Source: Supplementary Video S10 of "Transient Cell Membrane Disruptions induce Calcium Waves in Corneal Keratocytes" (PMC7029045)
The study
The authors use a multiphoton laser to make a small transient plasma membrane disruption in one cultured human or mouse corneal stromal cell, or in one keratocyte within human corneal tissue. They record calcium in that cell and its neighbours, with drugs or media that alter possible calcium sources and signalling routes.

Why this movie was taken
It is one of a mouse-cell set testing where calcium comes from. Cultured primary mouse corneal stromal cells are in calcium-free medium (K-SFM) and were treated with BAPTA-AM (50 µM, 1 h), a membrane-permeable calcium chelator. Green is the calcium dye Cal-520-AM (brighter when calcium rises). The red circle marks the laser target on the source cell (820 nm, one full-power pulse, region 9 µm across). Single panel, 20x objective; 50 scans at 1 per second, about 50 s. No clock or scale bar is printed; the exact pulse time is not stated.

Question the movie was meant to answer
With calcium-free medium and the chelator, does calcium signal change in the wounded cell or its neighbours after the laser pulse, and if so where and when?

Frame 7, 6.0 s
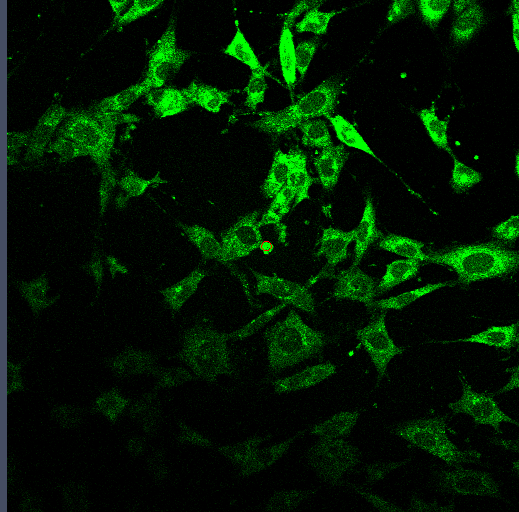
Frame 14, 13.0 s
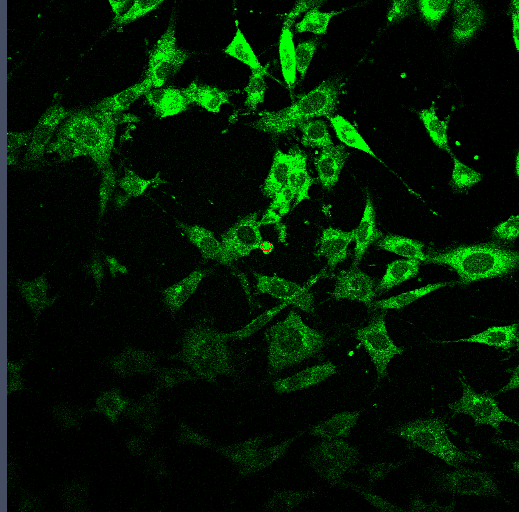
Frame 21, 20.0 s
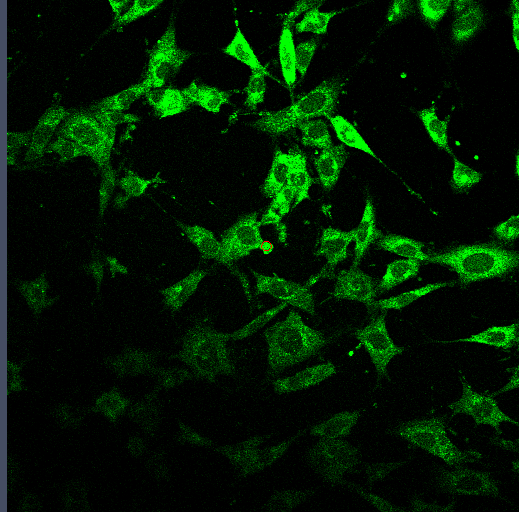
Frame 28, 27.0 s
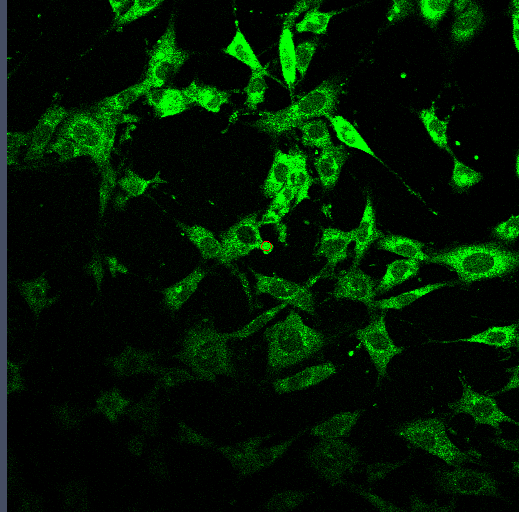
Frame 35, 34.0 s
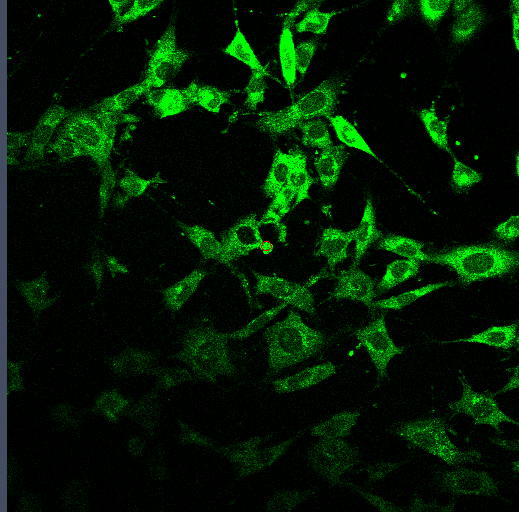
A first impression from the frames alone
The wounded cell makes one calcium transient only after a 13–15 s delay, despite BAPTA and calcium-free medium. Frames: the source cell shows no whole-cell rise in the scans just after the pulse. Nucleus and cytoplasm then brighten together from about 14–16 s, peak near 20 s and recover by about 27 s. The nuclear peak is about 1.8 times its 13 s level, so it exceeds its starting level even after the early loss. The touching neighbour does not change with it, which argues against a focus shift. Knowledge: a tear with an inward calcium gradient should raise calcium at once, and the study's calcium-free movie without BAPTA brightens by the first scan. Inference: stores may discharge once buffer is used up or has leaked out, or a slow messenger such as IP3 may reach threshold. Trace calcium entering through the wound is also possible. A spontaneous event that happened to fall in this cell cannot be excluded from one wound.

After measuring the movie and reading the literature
Wounded, calcium-chelated cell flashes calcium about 15 seconds late
In one of the two chelator-treated wounded cells that could be examined, a laser tear gave no immediate whole-cell calcium flash but a single one about 15 seconds later while soluble dye signal was falling, whereas all four wounded cells examined in calcium-free medium without the chelator began to brighten by the next scan; the cause of the delay is untested.

The claim rests on one event in one cell, present in 1 of 2 BAPTA movies. Repeat wounds, an insensitive dye and BAPTA measurement are missing and cannot be run on these files; the only repeat, human S5, was negative.

A membrane tear normally raises calcium at once. Here the cell was loaded with the chelator BAPTA in medium the authors call calcium-free. The paper says signalling was completely inhibited, but it counts neighbours.

The wounded cell was not silent. The pulse fell between the first two scans. The nucleus dimmed from 64 to 44 in eight scans, stayed flat, rose from about frame 16 to 84 at frame 21, was back to 42 by frame 28, and then fell to about 20. Far cytoplasm rose by about a fifth. Of 361 cell-containing tiles, all seven that clearly rose and fell in this window lie in this cell, and neighbours did not follow. The field did not drift.

Comparison gives the delay meaning. In 4 of 4 calcium-free movies without BAPTA, the wounded cell began to brighten by the next scan; in 3 of 4 the nucleus then fell below its start, as it does here. This suggests the cell was wounded in the same way but responded late. S5 showed neither rise nor clear signal loss, so it is a non-repeat or an ineffective wound.

Peak times are earlier on the wound side of the nucleus than on its far side (20.4 against 21.6), and later in far cytoplasm. But onset estimates in the cytoplasm are unordered, half-rise times do not follow distance, and the innermost band could not be fitted. I do not claim a wave from the wound.

The best explanation, at about 50%, is that BAPTA holds calcium down until it is filled or lost through the tear. What is seen is a late flash and falling soluble signal; buffer loss, BAPTA as the cause, and the calcium source are untested. Store discharge or IP3 remains possible, but the thapsigargin-treated source also rose at once, so an early rise need not come from stores. Relay is weaker yet open, because neighbours in S7 and S9 respond after similar delays and the ownership of the targeted process is not certain. A spontaneous event cannot be excluded.

Fig. 3a, the figure for this movie, shows no visible rise in its stills; Fig. 2 and the legends add no trace. The nearest opened paper, PMC11023258, shows later source-cell oscillations, not a first rise delayed under a chelator. With external EGTA, Dictyostelium shows no rise. What remains new is a single delayed flash in one cell, worth repeat wounds.

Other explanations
1. Threshold store discharge (IP3 or store overload) without buffer loss, 20%. For: sharp rise after a flat interval. Against: S7 and S9 sources show no such delay. With thapsigargin (S8) the source still rose at once and saturated, so early rise need not be store-derived; trace entry is possible.
2. Relay to this cell as an unwounded neighbour, 10%. For: neighbours in S9 measured at peak frames 12 and 17, and scan peaks in S7 at 14-21, a similar delay; the circle lies on a thin process whose owner is not certain. Against: signal loss begins just after the pulse and the nucleus ends dark, as in wounded cells of S2, S7 and S9; no other cell responds.
3. Spontaneous transient, 10%. Against: none of comparable size in other cells, but only about 50 s of one field was examined and event centres outside f10-41 were not scanned. The weak spatial order gives little help.
4. Focus, shape or optical artefact, 5%. For: no insensitive channel; the laser-spot ROI correlates -0.75 with the nucleus over f9-35, though its residuals are dominated by the pulse step. Against: nucleus and cytoplasm rise together, adjoining cells unchanged, no XY drift.
5. Peak marks hole sealing, 5%. Against: nucleus keeps falling, 42 (f28) to about 20 (f41), although falling calcium could contribute.
The first reader's store or IP3 account is neither shown nor excluded.

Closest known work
Nearest opened paper: PMC11023258 (passages), same laboratory and method in corneal epithelium. Same: the wounded source cell can show later calcium rises (oscillations in living mouse cornea). Differs: these follow the initial wave, and no BAPTA passage was returned. What is left as new: a single first whole-cell rise delayed about 15 s in one BAPTA-loaded wounded cell.
PMC7029045 (opened in passages): source paper; neighbour counts only under BAPTA.
PMC5964096 (opened in passages): Dictyostelium laser wounds; with external EGTA no calcium rise (n = 20) and dye entry continues; stores contribute to the rise. Differs: external chelator, no delayed transient. This result goes against expecting any rise without external calcium, in another organism.
PMC10886852 (opened in passages): review repeating this, and calcium-induced release.
PMC7895973 (opened in passages): MCF7 wounds; time of maximum calcium read as hole closure; no chelator passage returned.
PMC6409003 (not opened, abstract opening only): IP3-mediated oscillations after wounding in corneal endothelium.
PMC2835761 (not opened, abstract opening only): calcium spikes induced by BAPTA-based dyes in neurons; a lead for chelator-linked spontaneous spikes.
No search returned this delayed event.

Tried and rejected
XY drift, repeated frames, saturation and field-wide brightening: rejected. Focus shift: unlikely, touching cells unchanged, but not measurable. Similar events in other cells: none here; the same filter finds neighbour responses in S7 and S9, so it can detect real ones. Dye-loss-corrected amplitude: dropped, fits unreliable. Wave from the wound: narrowed to peak timing only, because onset and half-rise times do not follow distance. Hole closure as the cause of the peak: disfavoured by continued signal loss.

